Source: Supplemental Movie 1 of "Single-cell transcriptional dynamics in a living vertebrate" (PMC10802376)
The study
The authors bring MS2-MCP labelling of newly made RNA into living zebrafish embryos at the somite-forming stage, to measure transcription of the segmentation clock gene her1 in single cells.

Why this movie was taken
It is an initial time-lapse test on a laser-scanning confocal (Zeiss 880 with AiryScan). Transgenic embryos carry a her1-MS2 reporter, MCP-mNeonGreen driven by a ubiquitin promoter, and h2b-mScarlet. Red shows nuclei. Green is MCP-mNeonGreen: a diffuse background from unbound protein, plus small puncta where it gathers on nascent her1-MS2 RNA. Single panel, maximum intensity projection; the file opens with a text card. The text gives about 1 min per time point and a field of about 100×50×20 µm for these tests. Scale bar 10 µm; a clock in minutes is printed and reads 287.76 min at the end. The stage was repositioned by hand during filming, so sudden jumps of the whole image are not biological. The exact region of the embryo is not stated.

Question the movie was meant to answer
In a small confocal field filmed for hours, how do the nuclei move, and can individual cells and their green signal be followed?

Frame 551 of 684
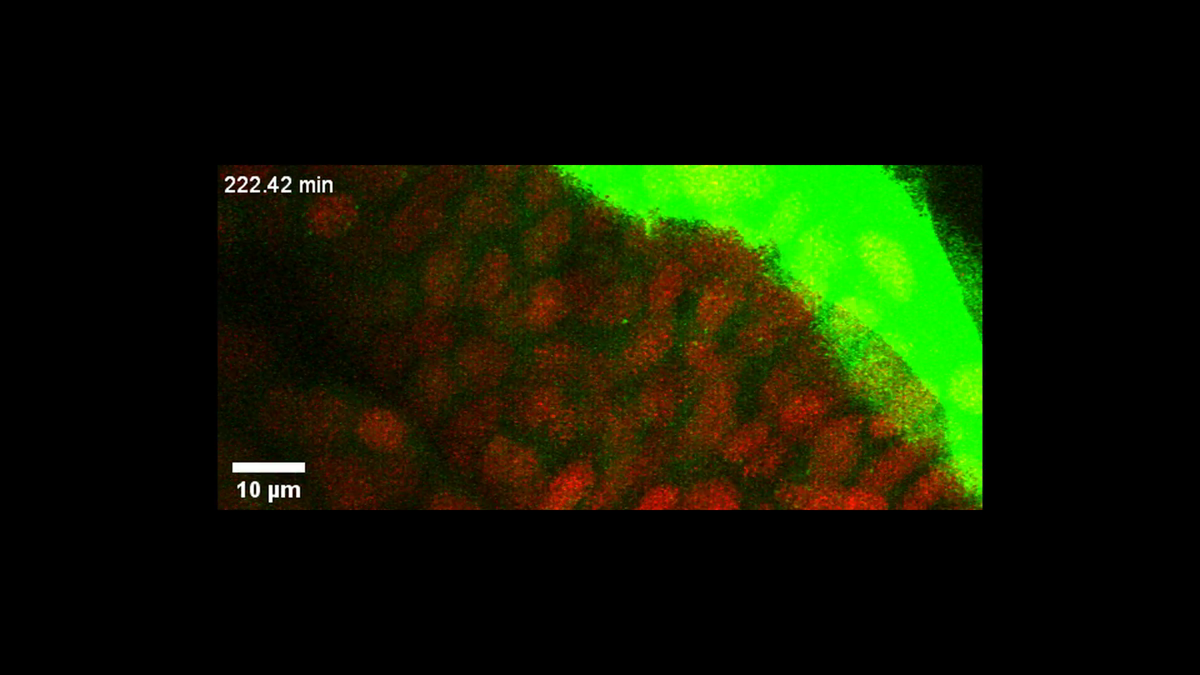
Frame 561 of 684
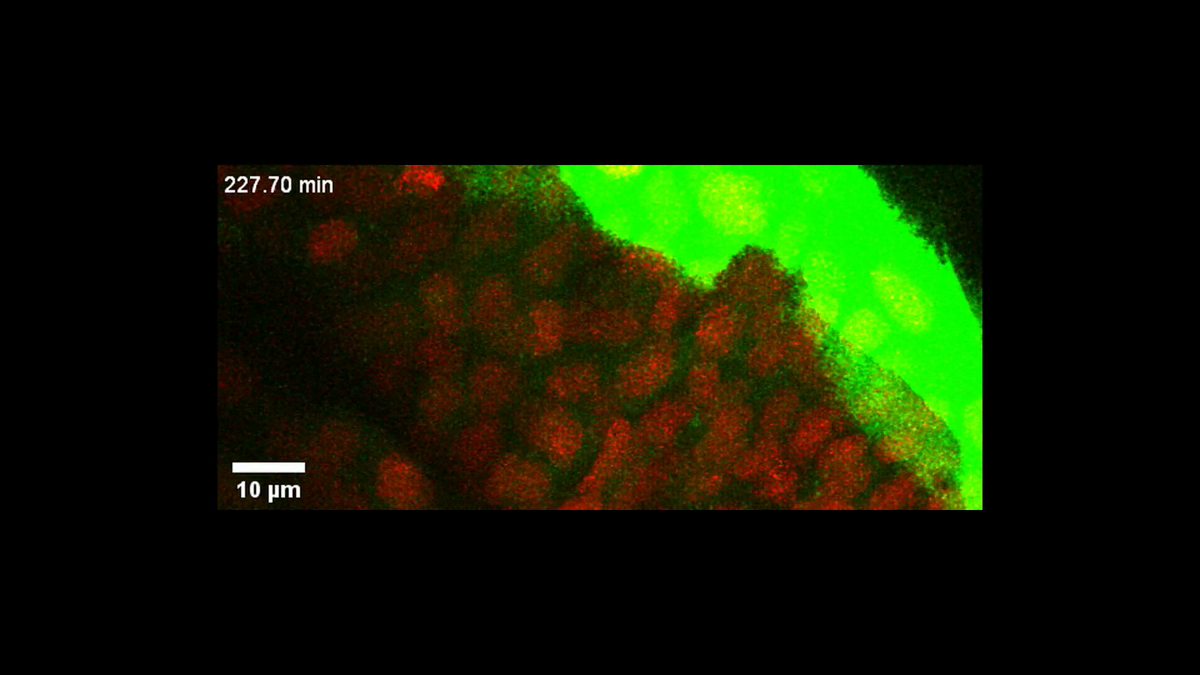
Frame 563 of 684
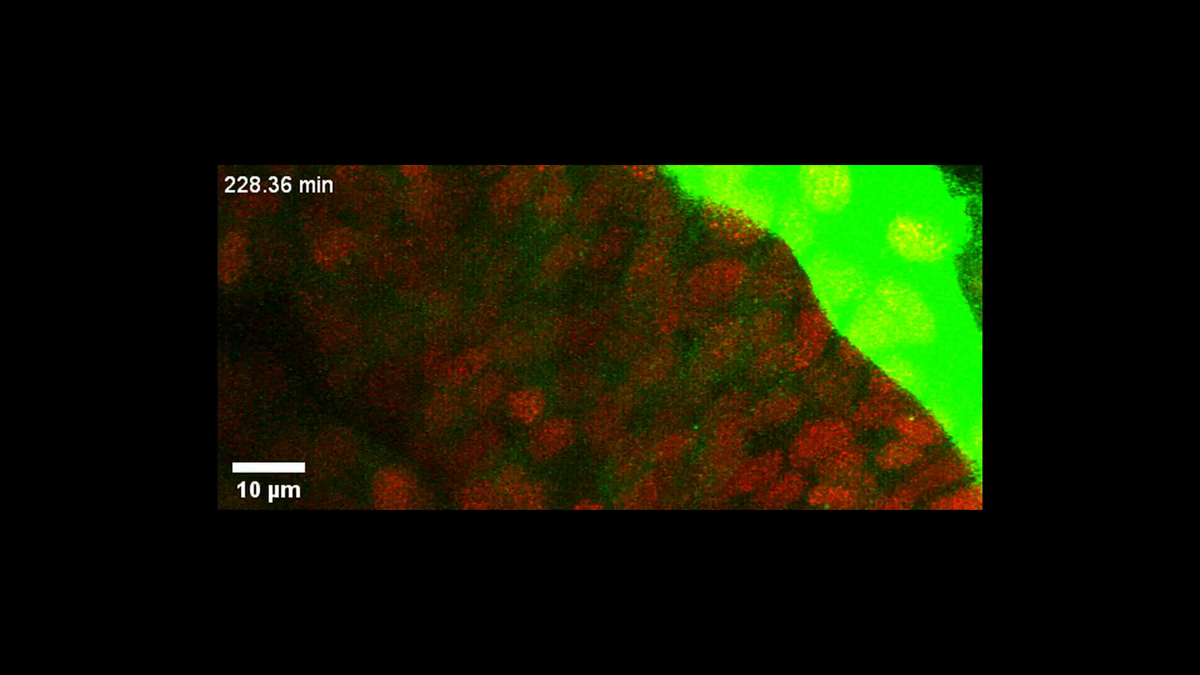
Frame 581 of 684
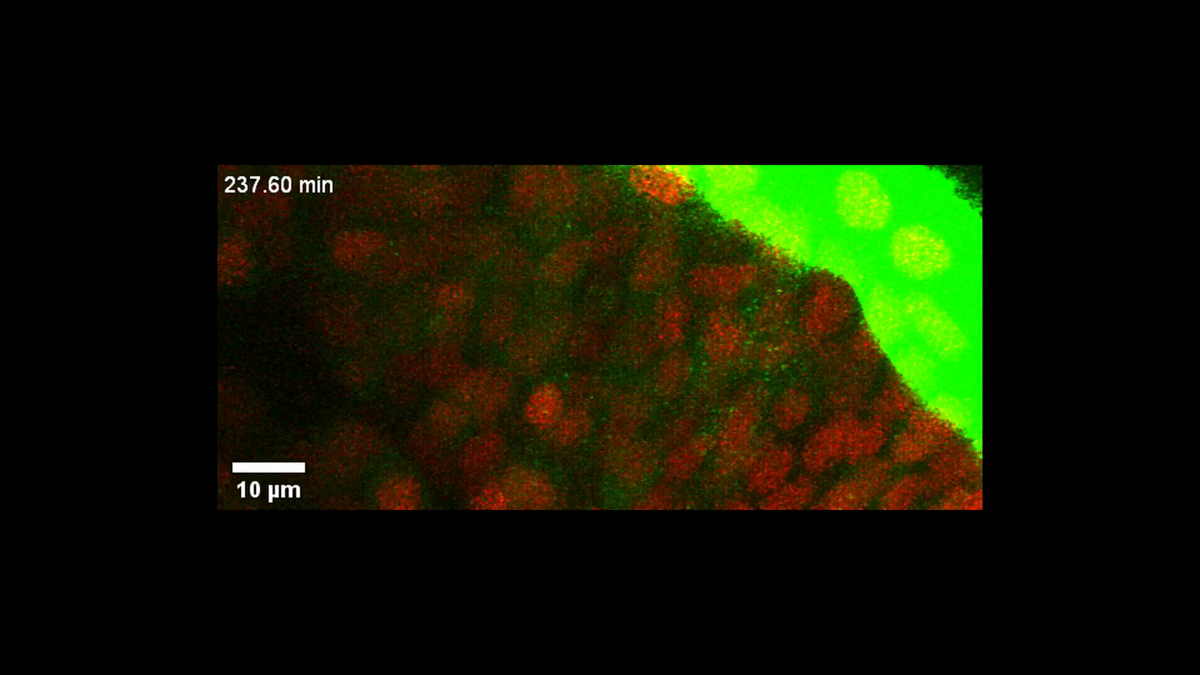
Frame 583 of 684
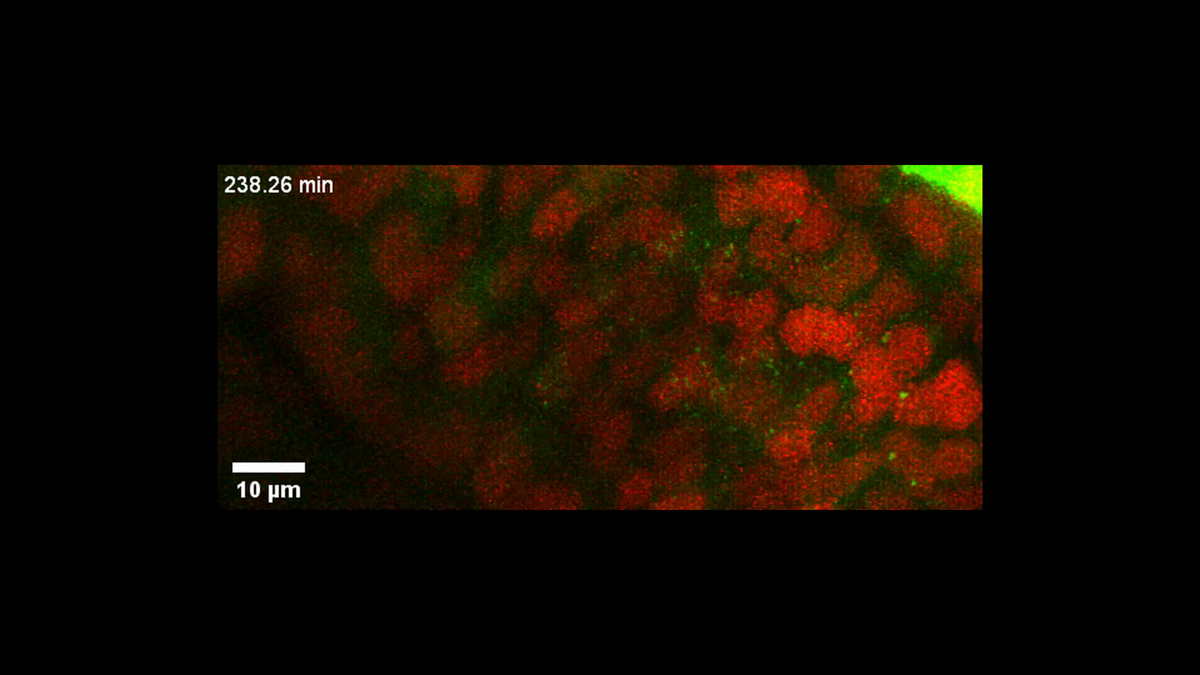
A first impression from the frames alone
Many fine MCP specks lie between nuclei, more than the reporter loci could produce. Seen: from about 231 to 240 min a scattered population of small MCP specks appears where shortly before there were only one or two spots. Many lie outside H2B, and they persist after refocusing onto well-sampled nuclei. Established: a nascent-RNA punctum should sit at one or a few loci inside a nucleus. Inference: these could be released her1-MS2 RNAs or RNA granules still carrying MCP, which would let the reporter follow RNA export and decay as well as synthesis. MCP aggregates or vesicles remain a plain alternative.

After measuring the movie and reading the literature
Tiny tag specks cluster, then fade
In one movie of one zebrafish embryo carrying a live tag for new clock-gene RNA, clusters of tiny specks with no preference for nuclei appear and fade within about 15 minutes in one clear episode and come up again in a weaker one about 37 minutes later; they could be finished RNA in the cytoplasm or clumps of the tag itself, and the control that would decide is missing.

Whether these specks are RNA cannot be settled from the files. The tests that would decide, tag-only embryos on the same microscope, MS2 smFISH and a transcription block, are not available, and the one causal test I could run, nuclear bursts preceding specks, came out negative. All of this comes from one movie of one embryo.

What is seen. At about 231-248 min small green puncta gather in patches, 2.8 per frame on average. Clustered spots reach about 13.8 per frame, three to four times the number expected from scatter, and an inverted-image control finds almost nothing. Ordinary bright spots prefer nuclei, 62-64% against 36-39% for nearby points. During the episode that preference disappears. The specks are not more outside nuclei than random points; they simply ignore nuclei. In one isolated cell pair they lie visibly in cytoplasm. The first reader was right about many small specks outside H2B, but wrong that only one or two spots were there before: there were 4-9 off nuclei per frame.

The clusters then fade, nearly all by 252-256 min, while nuclear contrast holds and one or more bright spots persist. The rate is poorly known, 1.5-6.9 min half-life over 12 analysis settings, and one image jump falls within the decline. The rise is crossed by several jumps. A weaker nucleus-blind episode comes up at about 276 min without a flagged jump. Two earlier clustered episodes, near 43 and 202 min, do not show the off-nucleus shift, so I claim 2 of 4 episodes and no rhythm.

What is inferred. The reporter's loops stay in mature her1 RNA and the tag has no nuclear signal, so exported RNA should be labelled; her1 RNAs are countable dots in fixed cells. I give RNA, single or in granules, about 50%. Against it: few bright nuclear loci just before the rise, no matching rise of diffuse tag when specks fade, and persistence. In 6 of 6 frame pairs, 20-56% of specks stay within 0.9 um for about a minute, above local chance, which is slow for free mRNA and suits granules, aggregates or vesicles (about 33%).

The paper does not report the specks. Its tag-only control is a light-sheet slice, and legend and text disagree on the result. The other opened movies show segmented nuclei only. The nearest opened paper follows bmp2b-MS2 mRNAs live in zebrafish; only the clock gene and its transience would be new.

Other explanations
1. MCP aggregates, or MCP in vesicles/lysosomes; about 33%. For: persistence above local chance in 6 of 6 frame pairs; no nuclear burst seen beforehand; tdMCP-NLS aggregation is known; no organelle marker. Against: most specks fade within about 15 min in the one clear episode; the legend of Supplemental Fig 2B says MCP-only fish show no puncta, but on a light sheet that may not resolve such specks.

2. Change of sampled depth or cells by stage moves; about 12% as the whole explanation. For: jumps at 563, 569, 573, 575, 583, 589 and 601 cross the rise and part of the fall. Against: clusters also fall between jumps (13.8 to 8.0 before 601, 3.5 to 0.5 after); nuclear contrast is flat; the weaker 276-min episode rises without a flagged jump. Slow drift in z is not excluded.

3. Green autofluorescent granules; about 4%. Red signal at specks is only 0-3 units above surroundings. A green-only source is untested.

4. Noise or compression; about 1%. Inverted control near zero.

5. Nascent loci in dim or overlapping nuclei: may explain some individual specks, not groups beside one nucleus. The 4 +/- 2 transgene copies are thought to share one site.

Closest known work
Nearest, PMC13644797 (opened at passages): zebrafish with 2xMCP-NLS-EGFP and bmp2b-30xMS2; mRNAs followed live by lattice light sheet. Same principle and animal; other gene, earlier stage, no clock.
PMC7837478 (opened at passages): zebrafish oligodendrocytes, NLS-tdMCP-EGFP and 24xMBS; live mRNA outside nuclei, with a no-MS2 control, which is missing here.
PMC5989725 (opened at passages): fixed zebrafish smFISH counts her1 RNAs per cell as dots, in on-off stripes. Same gene, not live.
PMC10936773 (search abstract only): MS2-MCP for endogenous cytoplasmic mRNA in living C. elegans.
Left as new, if the specks are RNA: a clock transcript seen live outside the nucleus, appearing and fading. No paper found in 7 searches shows that.

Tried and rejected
Noise: rejected, inverted control near zero. Random crowding: rejected for the main episode, clusters 3-4 times the scatter null. Focus loss as cause of fading: not supported, nuclear contrast flat, but a jump at 247 min leaves some doubt. Enrichment outside nuclei beyond chance: rejected; only the nuclear preference is lost. A 37-min rhythm across three or four episodes: withdrawn, 2 of 4 episodes lack the off-nucleus shift and peak times depend on threshold. A precise half-life: withdrawn, 1.5-6.9 min across settings. Nuclear loci preceding specks: not found. Diffuse green rising as specks fade: not found. Counting RNAs by brightness: not possible after display scaling and compression.

